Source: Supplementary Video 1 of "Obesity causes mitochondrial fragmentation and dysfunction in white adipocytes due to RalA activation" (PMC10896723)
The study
The authors test what the small GTPase RalA does in white adipocytes and their mitochondria, using adipocyte-specific knockout mice and cultured fat cells. The immortalized line comes from inguinal white fat preadipocytes of Rala-floxed mice; Cre lentivirus removes RalA, and the cells are then differentiated into adipocytes.

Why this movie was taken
It shows living, fully differentiated Rala knockout (KO) adipocytes; a companion movie shows KO cells with wild-type RalA put back. Imaging was by lattice light-sheet microscope in 3D over time. Red is MitoTracker Red (mitochondria); green is BODIPY (lipid droplets). Single panel, no treatment stated. The methods mention 60 time points. The printed clock runs from 0:00 to 10:31, read here as min:s (units are not printed), so about 11 s per time point. Scale bar 3 µm.

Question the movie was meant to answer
What do the mitochondria look like in adipocytes without RalA, and how do they move and change shape or connections over time?

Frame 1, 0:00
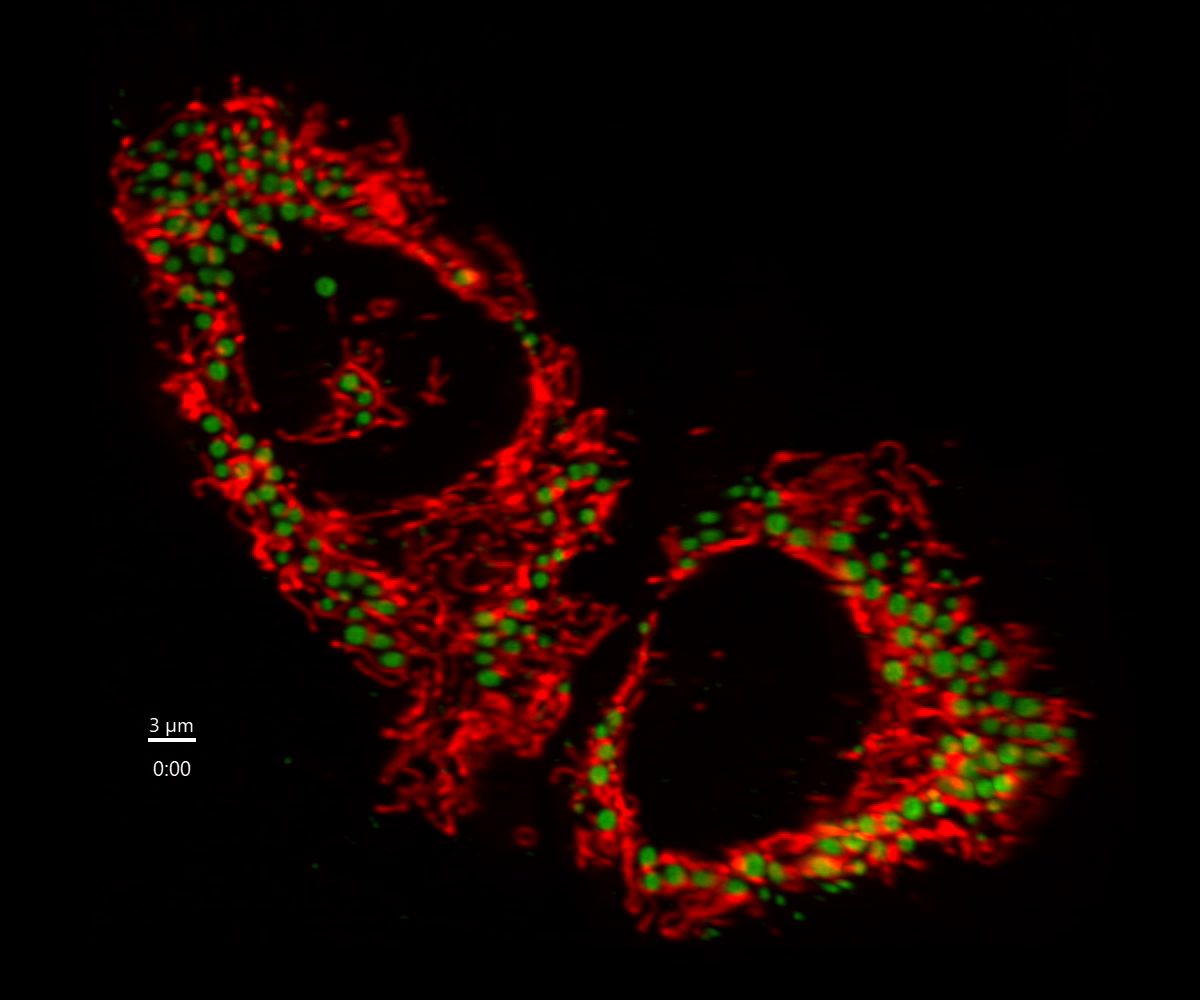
These two living fat cells lack RalA, a small GTPase known from other work to help insulin deliver GLUT4 to the adipocyte surface and, in dividing cells, to help recruit the fission enzyme Drp1 to mitochondria (both reviewed in PMC9139244). Mitochondria normally balance Drp1-driven division against fusion by mitofusins and OPA1, while motors carry them along the cytoskeleton. In adipocytes they also oxidise fatty acids and supply precursors for triglyceride synthesis, often beside lipid droplets. The movie asks how this balance looks without RalA.

At the start, most of the mitochondrial mass in both cells lies in long, thin, curving tubules, best resolved in the cytoplasm between the nucleus and the tapering end of one cell and at the looser cell margins. Many short pieces are present too, and some of these may be tubules passing out of the imaged depth. MitoTracker retention suggests that the mitochondria are polarised, though it does not measure potential here. BODIPY marks many separate droplets, around 1 µm across, as expected of cultured adipocytes rather than the single large droplet of mature white fat. Droplets and tubules crowd around two large dark regions, about 20 µm long, that are probably the nuclei; the tubules over one of them probably lie above or below it, or in a fold. The elongated state fits weak fission, but one frame cannot show rates, and the rescued cells are the needed comparison.

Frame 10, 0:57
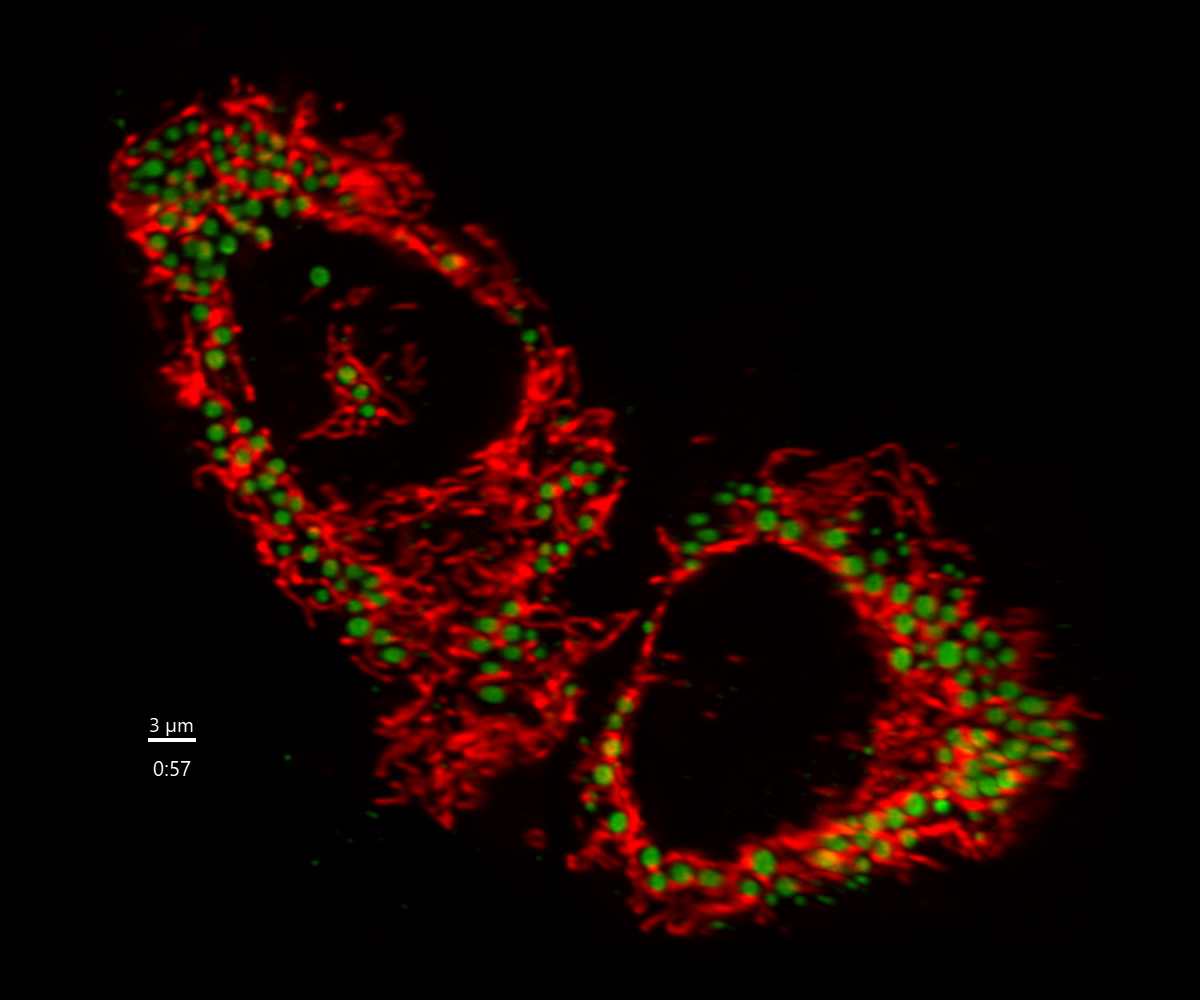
Without RalA, the mitochondria stay elongated but are far from still: within a minute the tubules bend, slide past one another and change overlap. This is clearest between the nucleus and tapering end of the upper cell, where strands at the tip go from mixed directions to lying more uniformly crosswise. A bundle of tubules pointing toward the neighbouring cell persists and its tip advances a little under 1 µm. Motors pulling along microtubules and general cytoplasmic motion could both contribute; I cannot separate them here.

The network shows no obvious shift toward fragments. Individual breaks and joins remain uncertain in the crowded regions, because crossing tubules can mimic fusion and a tubule leaving the imaged depth can mimic fission.

Lipid droplets keep their size and mostly move 0.4–0.7 µm together with their neighbours. In the upper cell, those on the flank facing the neighbour move toward the tapering end while those on the outer flank move away from it. Specks outside the cells shift by 0.2–0.6 µm as well, so slight drift contributes, but the opposed directions suggest that droplets are also carried with the surrounding cytoplasm. So impaired fission remains plausible but untested, whereas a general arrest of mitochondrial movement looks unlikely.

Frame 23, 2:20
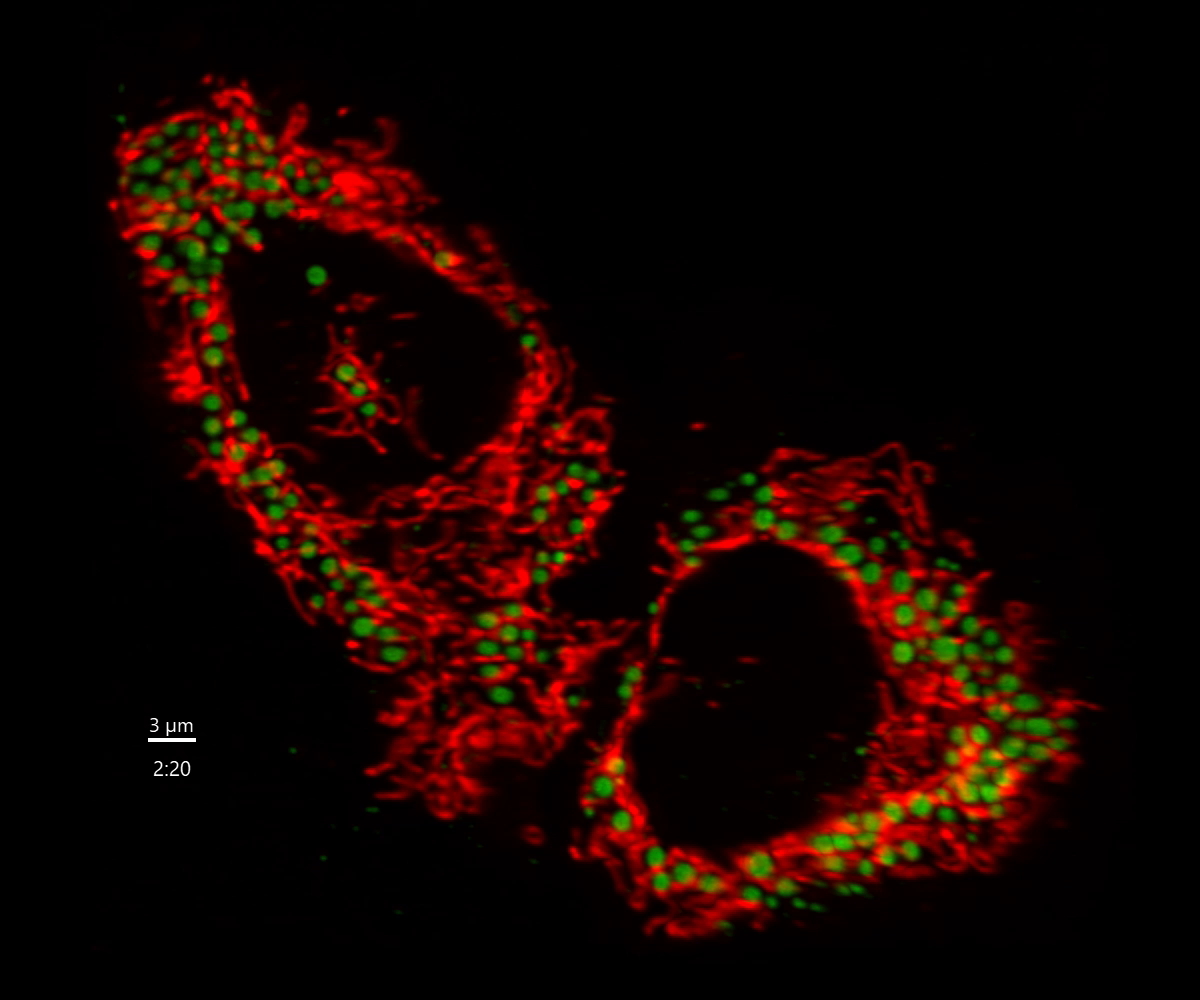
The mitochondria stay long but keep changing their paths, so losing RalA leaves the network mobile as well as elongated. At the lower cell's outer margin, looping tubules persist through the whole interval, and two lengths there come to lie side by side. The small mitochondrial cluster over the upper nucleus rearranges its arms: the long arm reaching toward the outer flank at 0:57 shortens, and by 2:20 several curved arms fan toward the flank and the tapering end, giving a star, probably by sliding and tilting into the imaged depth. Branches there could be crossings, so I cannot call fusion or fission. The bundle pointing at the neighbouring cell makes no sustained advance.

Droplets are not always carried together. Along the thin rim of the lower cell facing its neighbour, a small leading droplet and a pair behind it jump about 2 µm toward the outer arcs between about 1:36 and 2:01, at roughly 0.1 µm/s, and start to slip back by 2:20; those deeper in the rim move about 1 µm the other way. The jump is slow for a continuous motor run, so intermittent transport, pulling by attached mitochondria, or local cytoplasmic flow could each explain it. Droplet sizes show no clear change, giving no sign of net lipolysis or droplet fusion on this timescale.

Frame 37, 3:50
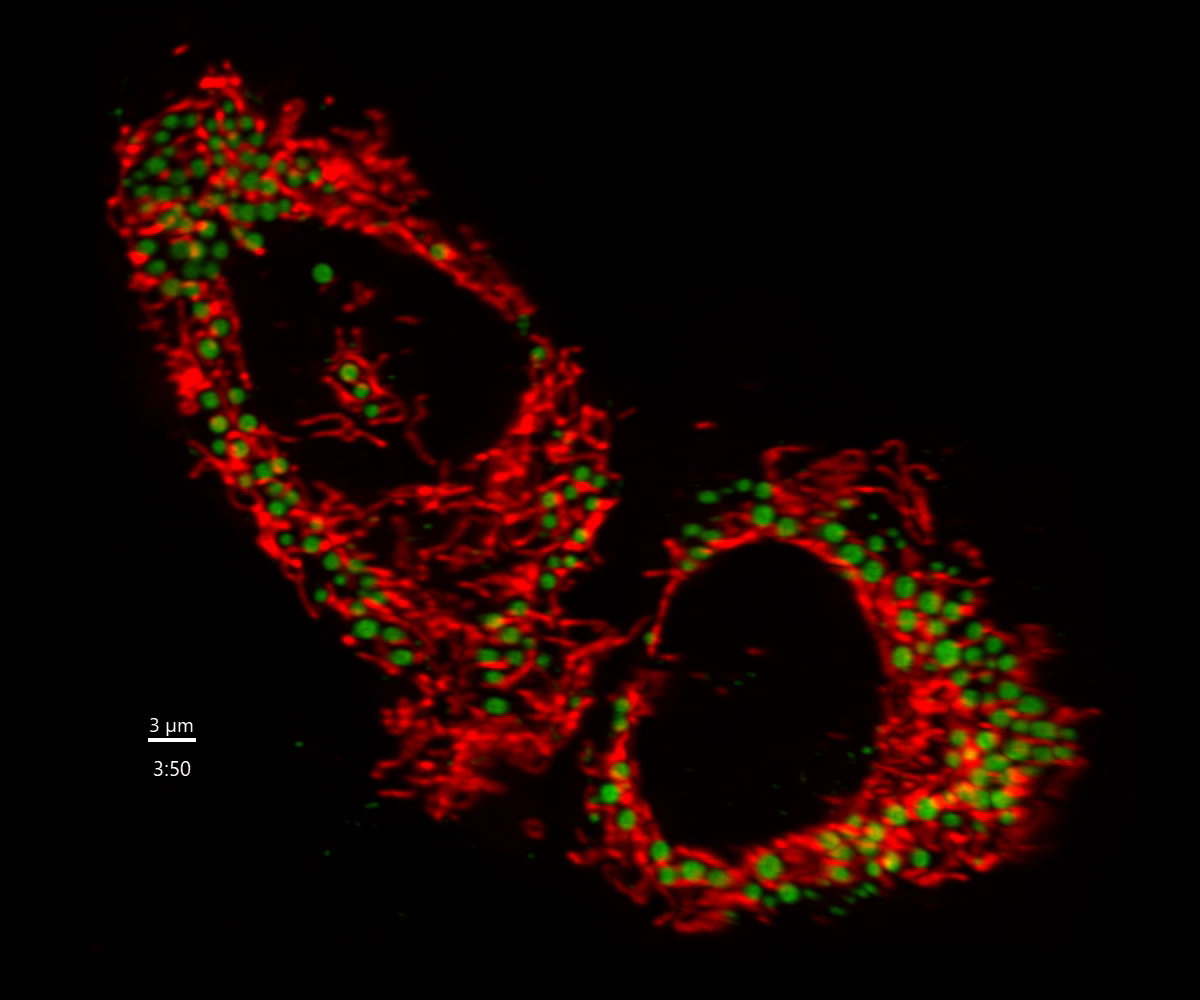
A mitochondrial strand in the lower cell's thin rim draws out and then parts, a candidate for a division without RalA. It runs almost continuously along the rim until 3:18, thinned to a faint stretch about 2 µm long; that stretch fades at 3:24 and is gone by 3:37, while the thicker upper piece itself recedes by less than 1 µm. Drp1-driven fission, mechanical rupture or separation of two overlapping tubules could explain this; tilting out of the imaged depth could also open the gap. If it is fission, RalA loss has not abolished division.

The strand thins while the rim droplets fall back: the small leader and the pair behind it retreat about 2.5–3.5 µm away from the outer arcs until about 3:05–3:30. Around the time the gap opens they turn and creep forward again by up to 1.5 µm. That timing fits a strand stretched by retreating cytoplasm and then relaxing, though shared flow in depth would look similar.

From about 3:05, a thin strand from the upper cell's bundle reaches across the space between the cells to the lower cell's rim. It thins around 3:24–3:30 but still reaches the rim at 3:50. Without a membrane marker, I cannot tell whether the two cells touch there. Elsewhere, long tubules still dominate.

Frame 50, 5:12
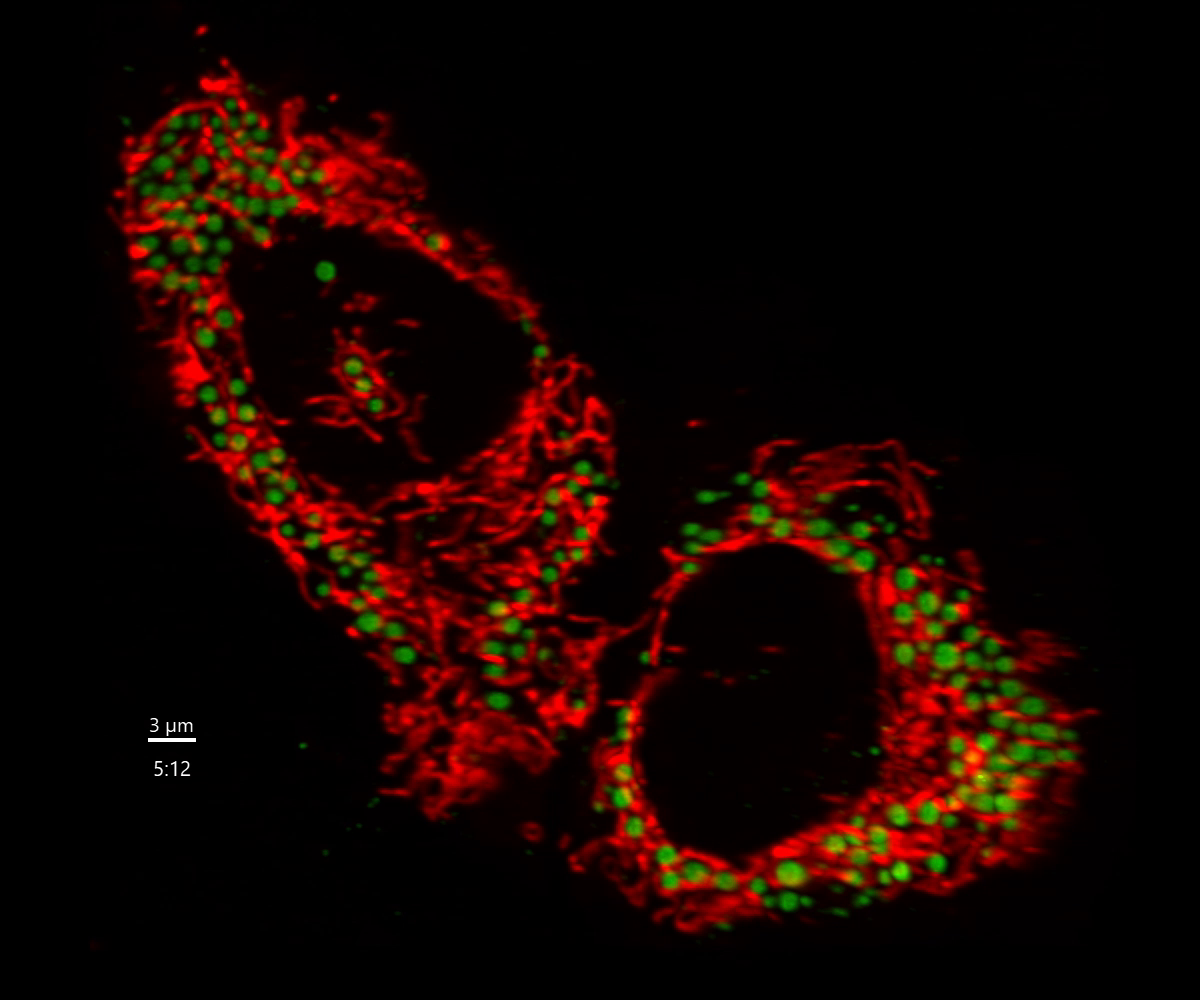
The mitochondria in both cells keep rearranging as long tubules, with no drift toward fragments. At the lower cell's outer margin, the arcs already running roughly side by side at 3:50 hold that arrangement, and an inner one looks longer by 5:12. On the upper cell's flank nearest its neighbour, a blurred mass resolves into looping strands. Sliding and bending along the cytoskeleton, or tubules moving into the imaged depth, probably explain this; new fusion is not needed.

In the thin rim, the parted strand stays open until about 4:53. From about 4:28 its lower piece reaches back toward the upper one, and by 5:00–5:12 the two ends nearly touch, with a faint signal between them. The gap of over a minute supports a real separation in this plane, though not specifically Drp1-driven fission, and the returning end shows that the piece remains mobile. The rim droplets waver by 1–2 µm without a burst and end about 1 µm further back.

The strand from the upper cell still meets the lower cell's rim at 5:12, so this contact has lasted about two minutes. Overlapping cell edges could produce it, so it does not show mitochondrial transfer.

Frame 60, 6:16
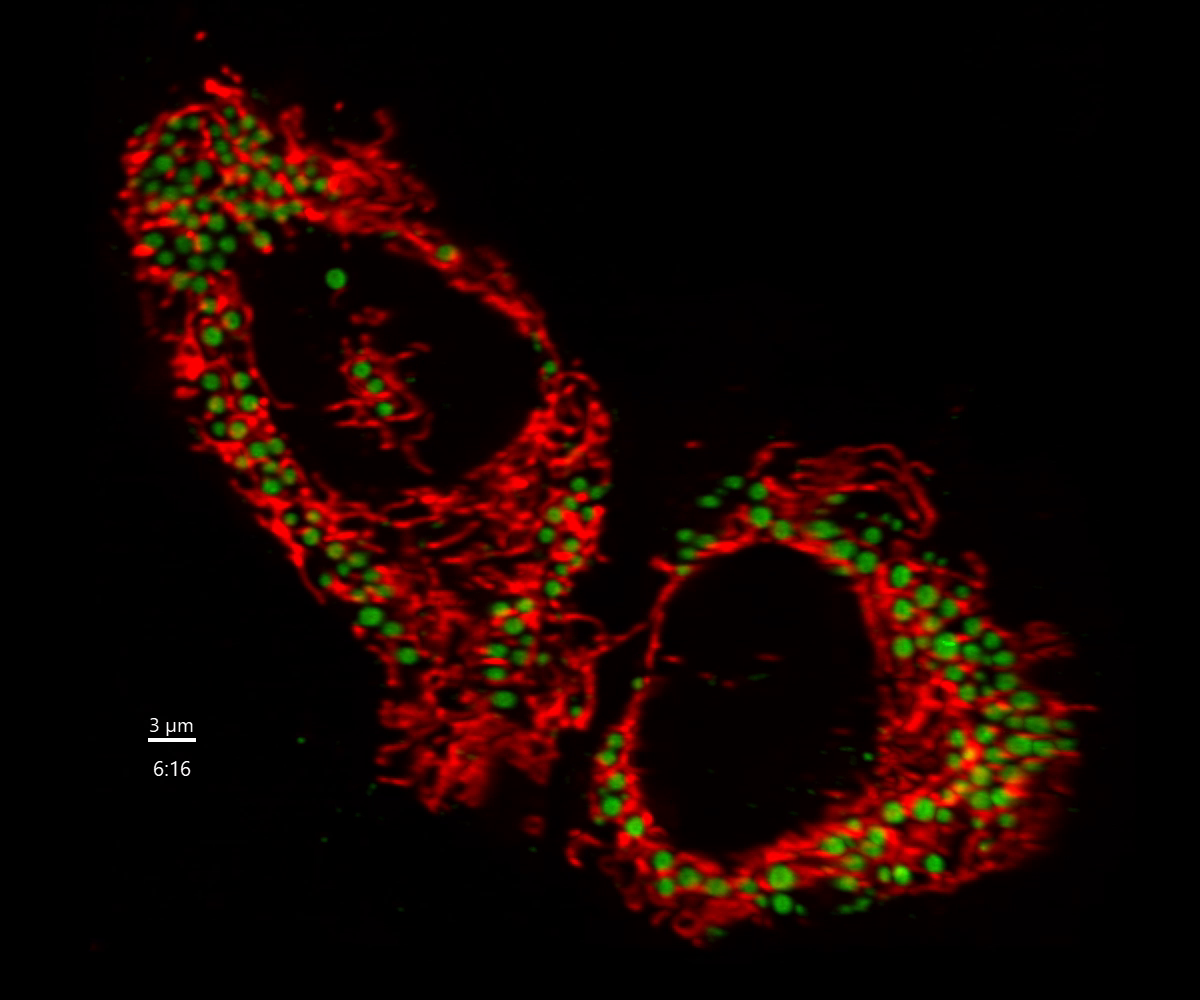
The cytoplasm of the upper cell shears slowly around the nucleus, carrying mitochondria and droplets with it. Droplets on the flank facing the neighbour move 0.5–1 µm toward the tapering end, while many on the opposite flank shift up to 0.6 µm the other way. The star of tubules over the nucleus and its three droplets move together by about 0.6 µm. Opposite directions argue against simple drift of the whole cell; cytoskeletal flow or turning of the nucleus could explain it. So part of the mitochondrial motion here is probably passive.

In the lower cell's thin rim, the gap closes: a thin strand runs through it from about 5:38 to 6:10, dimming again at 6:16. Meanwhile the leader and the droplet pair fall back about 1.5 µm, away from the outer arcs. The ends may have fused or merely overlapped, or the tubule may have returned to the imaged depth, so the earlier gap need not have been a lasting division.

Long tubules still dominate, and the outer arcs persist, so the elongated state remains stable without RalA.

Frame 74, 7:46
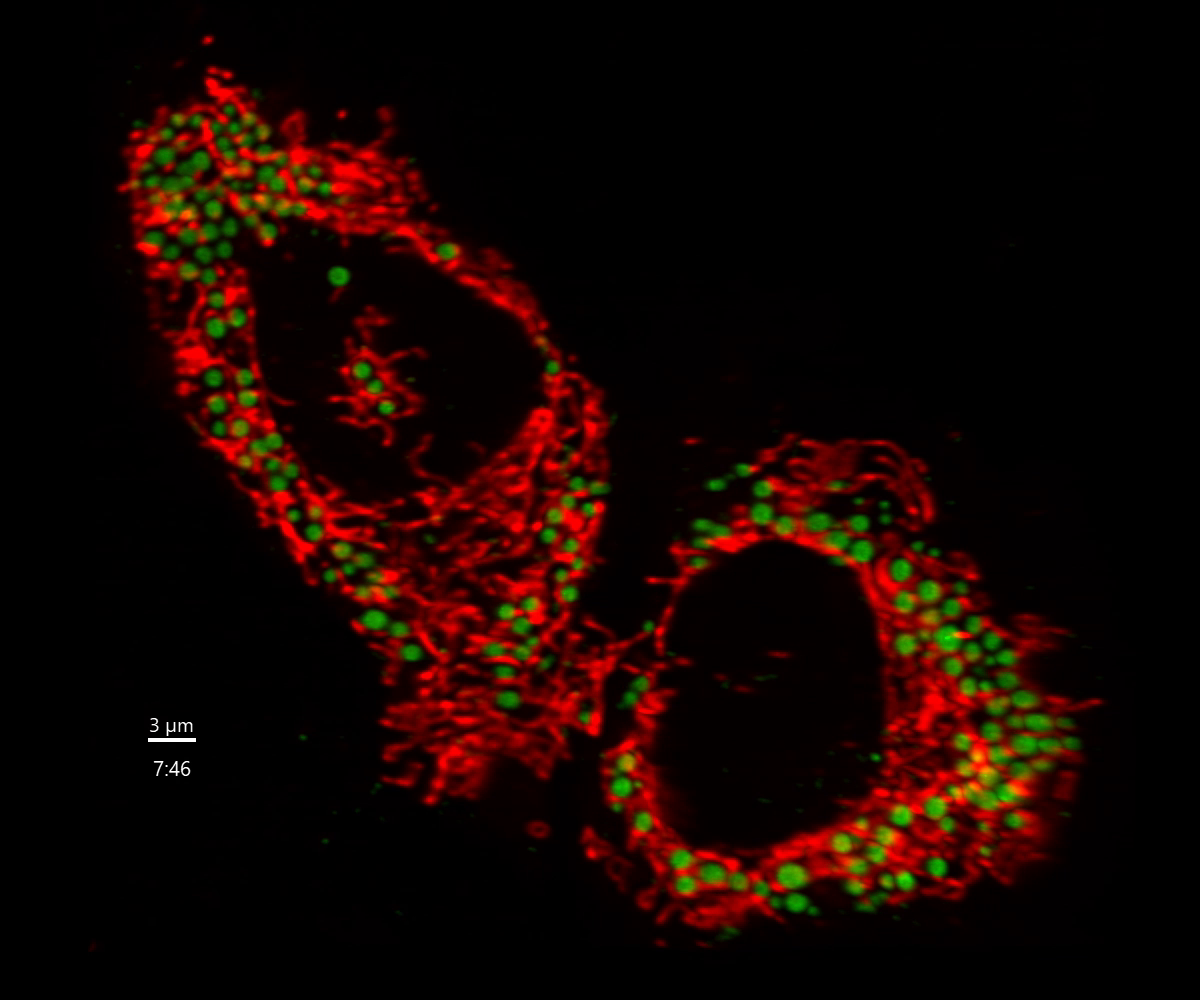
The lower cell's thin rim carries droplets in a stop-and-go way, and its mitochondrial strand comes apart again as they speed up. The small leading droplet and the pair behind it slip back another 1–1.5 µm until roughly 6:48, then reverse and advance 4–5 µm by 7:46. They are fastest between about 7:07 and 7:33, at 0.1–0.15 µm/s, while droplets deeper in the rim move only about 1 µm. This repeats the earlier jump-and-retreat on a larger scale. It fits intermittent motor pulling or a local pulse of flow, but not drift of the whole cell.

From about 7:00, as the burst begins, mitochondria start to spread from the rim's inner edge over the nucleus: short spikes and blurred material appear along it, and their area roughly triples by 7:39. The rest of that nucleus keeps its outline, so this is a local change, probably tubules sliding over or under the nucleus, or its edge tilting.

The strand stays continuous through 7:14, and by 7:46 it separates from the upper piece beside the droplet pair. Repeated closing and reopening at moving droplets favours overlap, sliding or tilting out of the imaged depth, though fusion and fission remain possible. Elsewhere, long tubules still dominate both cells, with no sign of wholesale fragmentation.

